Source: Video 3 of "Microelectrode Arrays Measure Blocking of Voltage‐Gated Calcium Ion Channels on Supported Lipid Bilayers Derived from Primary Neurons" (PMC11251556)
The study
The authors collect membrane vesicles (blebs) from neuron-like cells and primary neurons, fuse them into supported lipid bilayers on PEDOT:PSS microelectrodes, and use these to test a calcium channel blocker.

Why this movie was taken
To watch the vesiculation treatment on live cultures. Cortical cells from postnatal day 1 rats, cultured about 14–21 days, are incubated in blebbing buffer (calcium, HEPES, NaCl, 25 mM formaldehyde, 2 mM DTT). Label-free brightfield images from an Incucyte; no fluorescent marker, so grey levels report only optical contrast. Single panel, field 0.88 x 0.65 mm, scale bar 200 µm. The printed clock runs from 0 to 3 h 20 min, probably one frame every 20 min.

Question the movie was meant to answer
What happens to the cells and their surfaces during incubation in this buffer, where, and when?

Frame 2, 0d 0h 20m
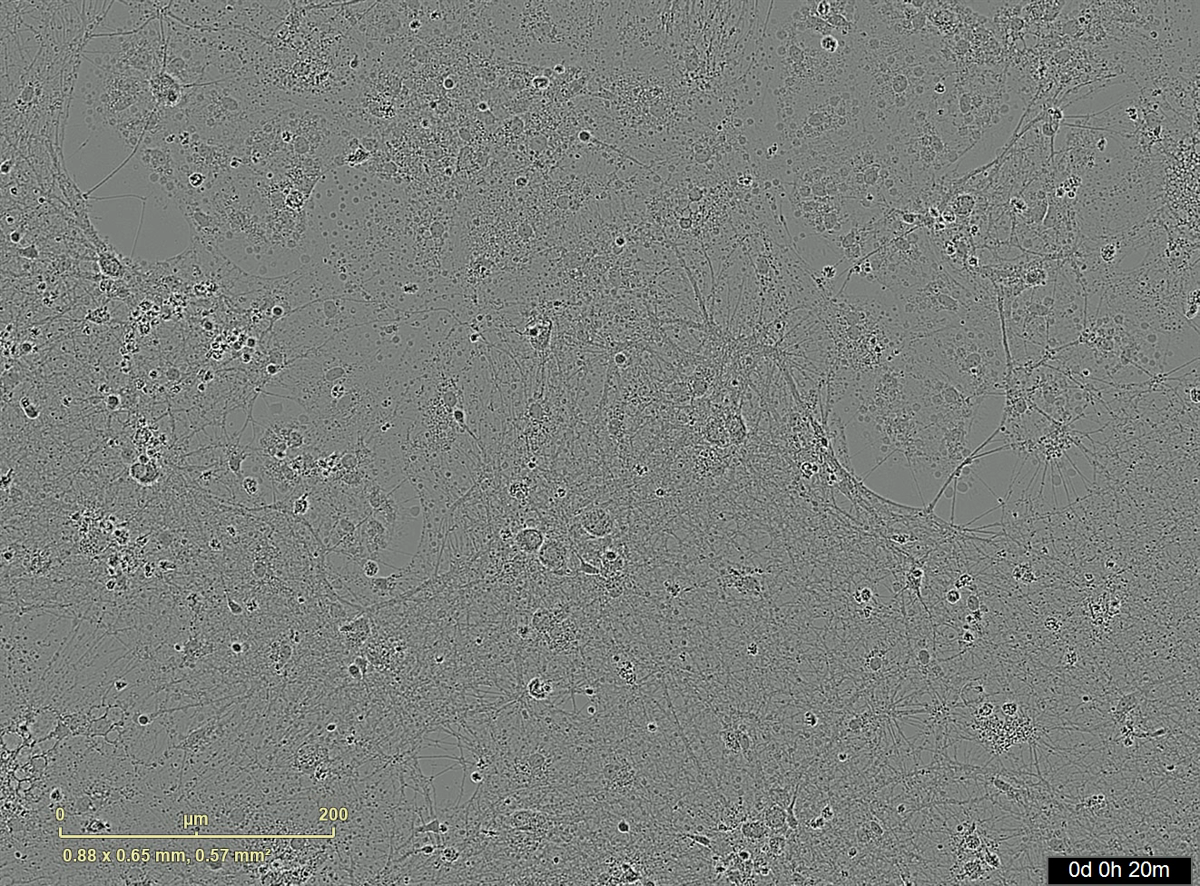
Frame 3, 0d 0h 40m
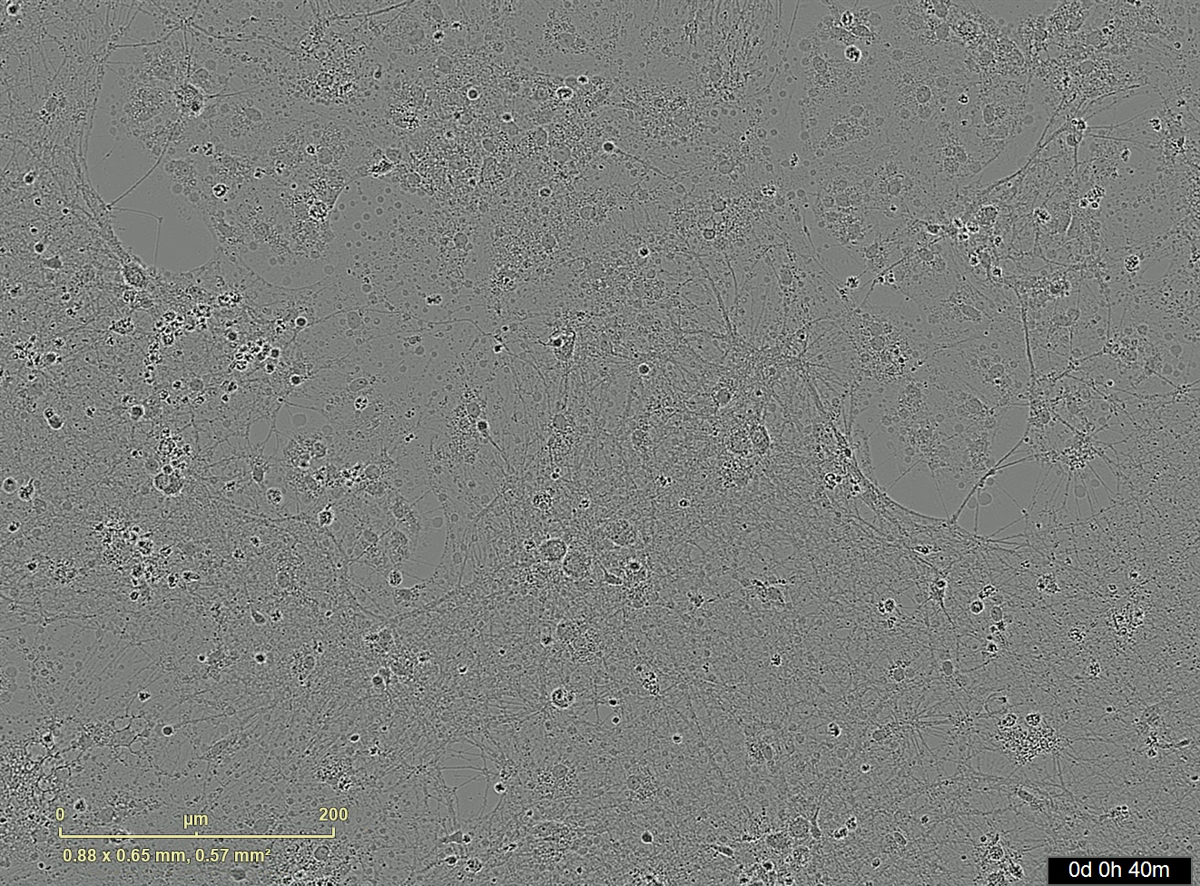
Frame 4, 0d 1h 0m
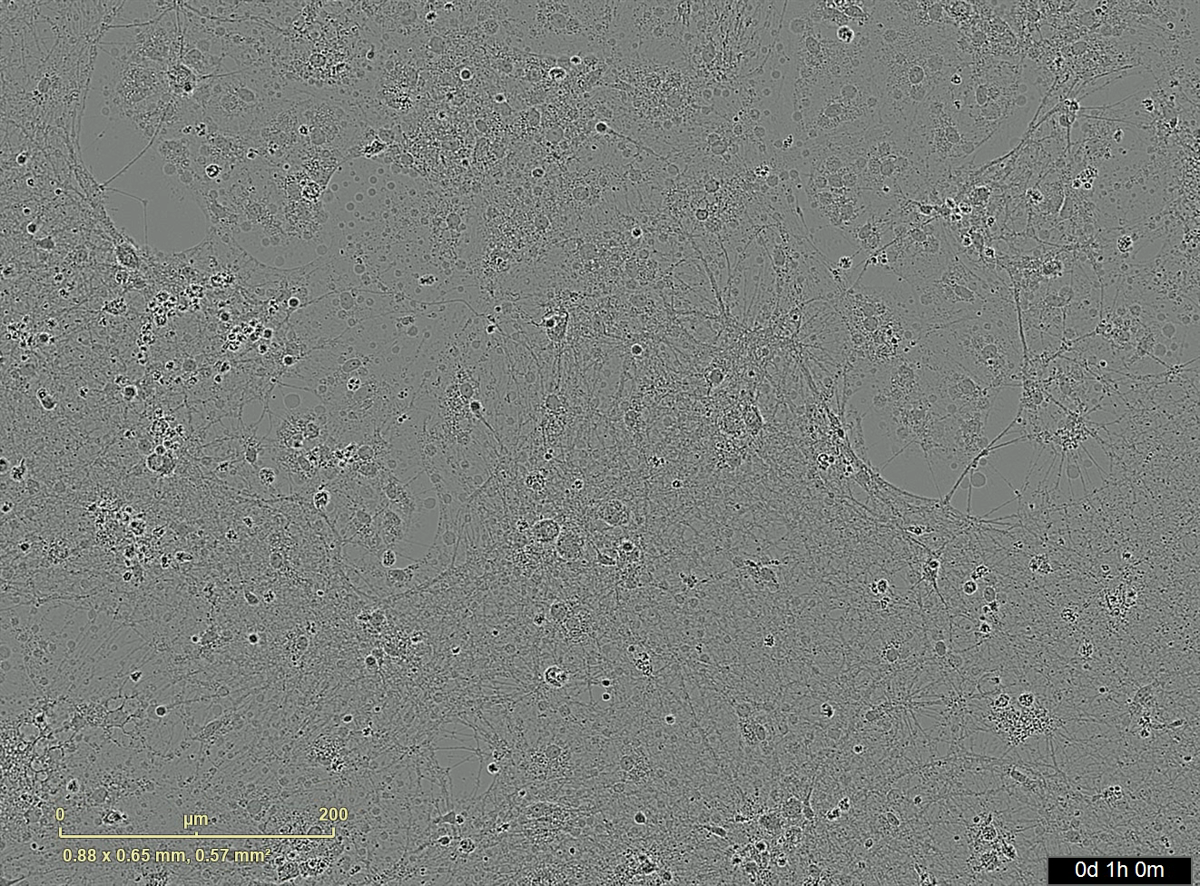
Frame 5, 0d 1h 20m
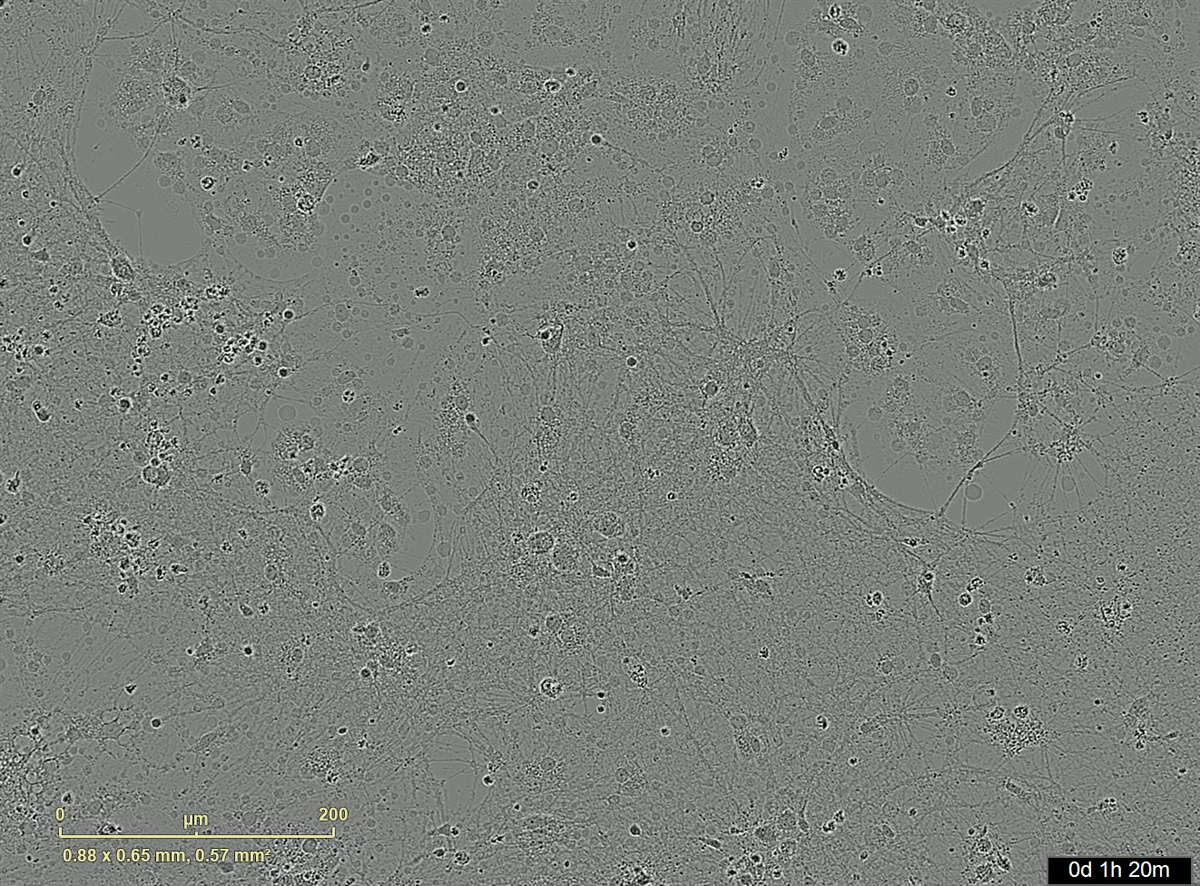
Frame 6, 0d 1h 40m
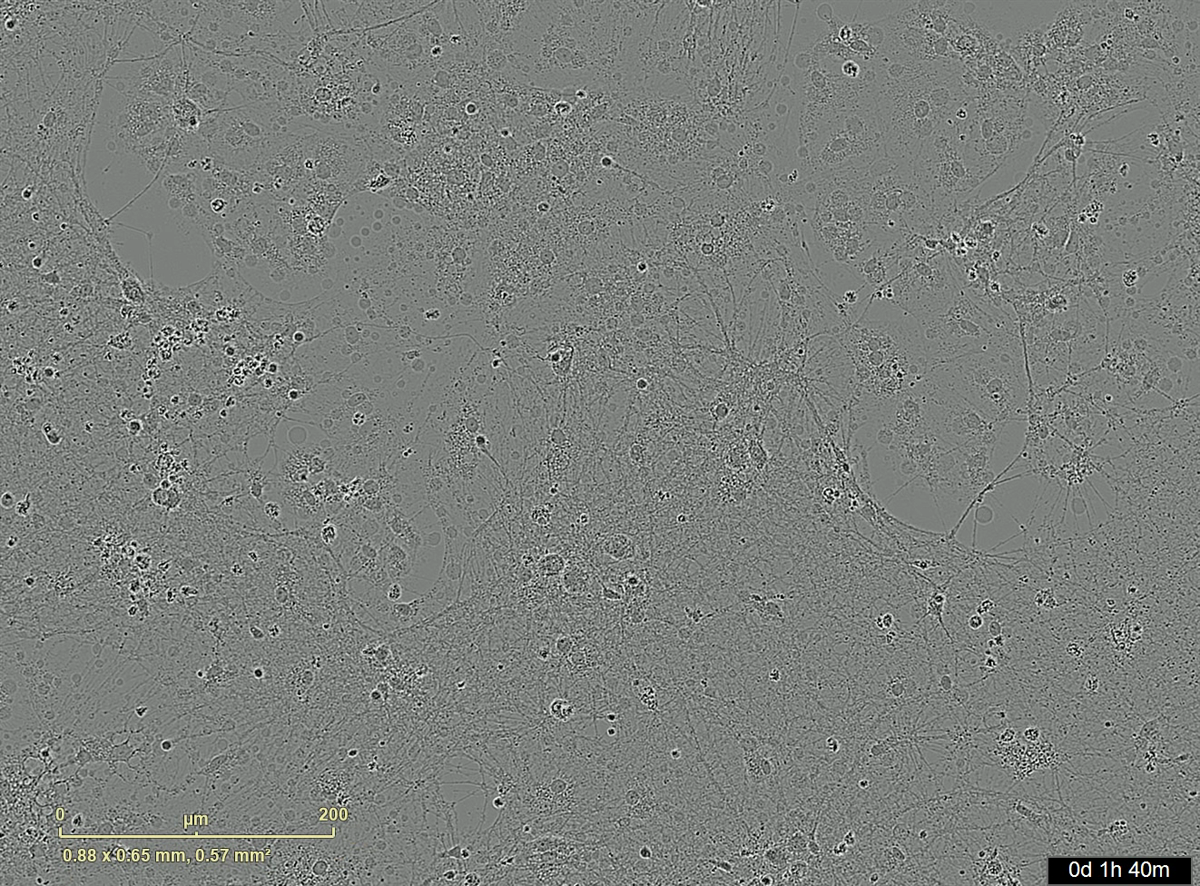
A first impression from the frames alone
Blebs sort by size: large ones grow in place while smaller neighbours empty. Seen: fine peppering at 20 min gives way to fewer, larger, widely spaced pale spheres. On the sheet the largest goes from about 3.5 to 10 µm while a 5.5 µm neighbour falls to a dot by 2 h 40 min. At the gap margin one of a pair vanishes while the other grows. Established: at equal tension a smaller membrane sphere needs a higher internal pressure. Inference: the cell acts as a shared reservoir and its blebs ripen like connected bubbles over hours, so harvest time would set vesicle size and number. The background mentions blebbing but not this competition. Merging, leakage or swollen vacuoles remain possible.

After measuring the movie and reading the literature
Big cell blebs grow while small neighbours shrink
On one smooth patch of cultured brain cells in blebbing buffer, 17 surface bubbles were clear enough to measure at 40 minutes; over the next hours three swelled to 7.7 to 10.3 micrometres while 14 stopped growing or shrank, the smaller ones mostly first.

Within 20 minutes in blebbing buffer the flat cells of this cortical culture carry many small spheres. Over the next three hours most vanish while a few swell. The first reader saw this correctly. After removal of stage jumps, spheres on one smooth sheet keep their places and change size in opposite directions in the same frames, which rules out focus or drift.

What is missing should be said first. Exchange between blebs was not imaged, there is one cortical movie at 20 min sampling, and independent bleb fates were not simulated. Gains and losses, which were compared, do not balance.

Of 17 spheres resolved on the sheet at 40 min, 3 kept growing, to 7.7, 7.7 and 10.3 um; 14 stopped or reversed. One reached 5.5 um at 80 min, held for 40 min and was 2.2 um by 160 min. Among spheres at their running maximum, those about to shrink are smaller than those about to grow at five of six times, overlapping at 100 min, and the dividing size rises from about 4 um at 60 min to about 6 um at 120 min. That is what ripening predicts: a threshold that overtakes former winners. But early size is not destiny: the widest sphere at 40 min lost.

Beyond the sheet the evidence is weaker. Across 133 automated tracks there is no size effect at 40 min, a positive one later, wide overlap between growers and shrinkers, and no link between 40 min and final size. Independent fates therefore remain a real rival, alongside tracking error. Contact fusion may explain the touching pair at the gap margin, but not the 5.5 um loser, which shrank while apart from its neighbours.

The reader's mechanism, fluid pushed from small to large spheres, is untested. Summed area of the sheet spheres stays roughly level while volume doubles, hinting at limited membrane; yet edge blebs are omitted, area is not balanced interval by interval and it falls field-wide.

The paper reports growth and says cortical blebs were too many to count. Fig 6d shows growth only, and Fig 3d shows SH-SY5Y numbers rising to a plateau. The SH-SY5Y movie shows no clear coarsening: 0 of 1. The nearest paper opened models Ostwald-like competition between inward blebs and leaves its test open. Ten searches of titles and abstracts gave no report for outward, chemically induced blebs. So the pattern is seen on one sheet, with a weaker echo elsewhere; ripening is the likeliest reading, and its cause is inferred.

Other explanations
1. Independent bleb fates (own inflow, leak or retraction time): about 25%. For: no field-wide link between 40 min and final size; outside the sheet growers and shrinkers overlap widely; gains do not balance losses; the widest sheet sphere at 40 min lost. Against: order of reversal by size on the sheet. Not simulated.
2. Contact fusion: about 5 to 10% as main cause; possible for the margin pair. Against: (354,208) shrinks while apart. Gaps were measured only to seeded spheres; (329,198) sits beside a large untracked pale bleb, so its 12.6 um gap in a check is not usable.
3. Detachment: under 5% as main cause. Losers shrink over one to three frames to a speck in place, but a loss within one 20 min interval cannot be told apart.
4. Swollen internal vacuoles: about 10% (this concerns what the spheres are and can overlap with ripening). For: label-free top view. Against: similar spheres lie beyond cell edges and on neurites; the paper calls them blebs.
5. Focus, drift or display artefact: under 2%. Opposite changes in the same registered frames.

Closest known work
Nearest: PMC9944300 (opened by keyword passages), a model of inverse blebs (giant vacuoles) in Schlemm's canal cells. It predicts Ostwald-like coarsening between vacuoles sharing membrane in one cell, with a threshold radius, large winning over small. Same: size competition, threshold. Differs: inward blebs, perfusion pressure, active cortex, and it speaks of experimental verification of the coarsening as a future test. Left as new: the pattern seen in outward, chemically induced blebs.
PMC8445475 (opened by passages): pressure-driven coarsening of embryonic lumens, extracellular.
PMC5709380 (opened by passages): single bleb growth; passages show no competition. PMC4632591 (not opened, abstract only): bleb retraction.
PMC6750080 (opened by passages): light-induced giant membrane vesicles; no ripening in the passages.
PMC3758302 (opened by passages): neuronal bleb damage; passages show no competition.

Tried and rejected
Free blob detection rejected: 130 'blobs' in frame 1, before blebs. Rim scores alone do not separate specks from texture (null 95th centile 7.1 in frame 1), so only seeded tracks above 2.3 um count. Margin-pair coordinates were wrong in a check and redone in a check. SH-SY5Y automated shrinkage rejected on viewing. The plain size-change correlation can arise from independent fates, so it was repeated on blebs at their running maximum. A closed volume exchange is rejected for the seeded sheet spheres, and interval-by-interval area balance also fails.

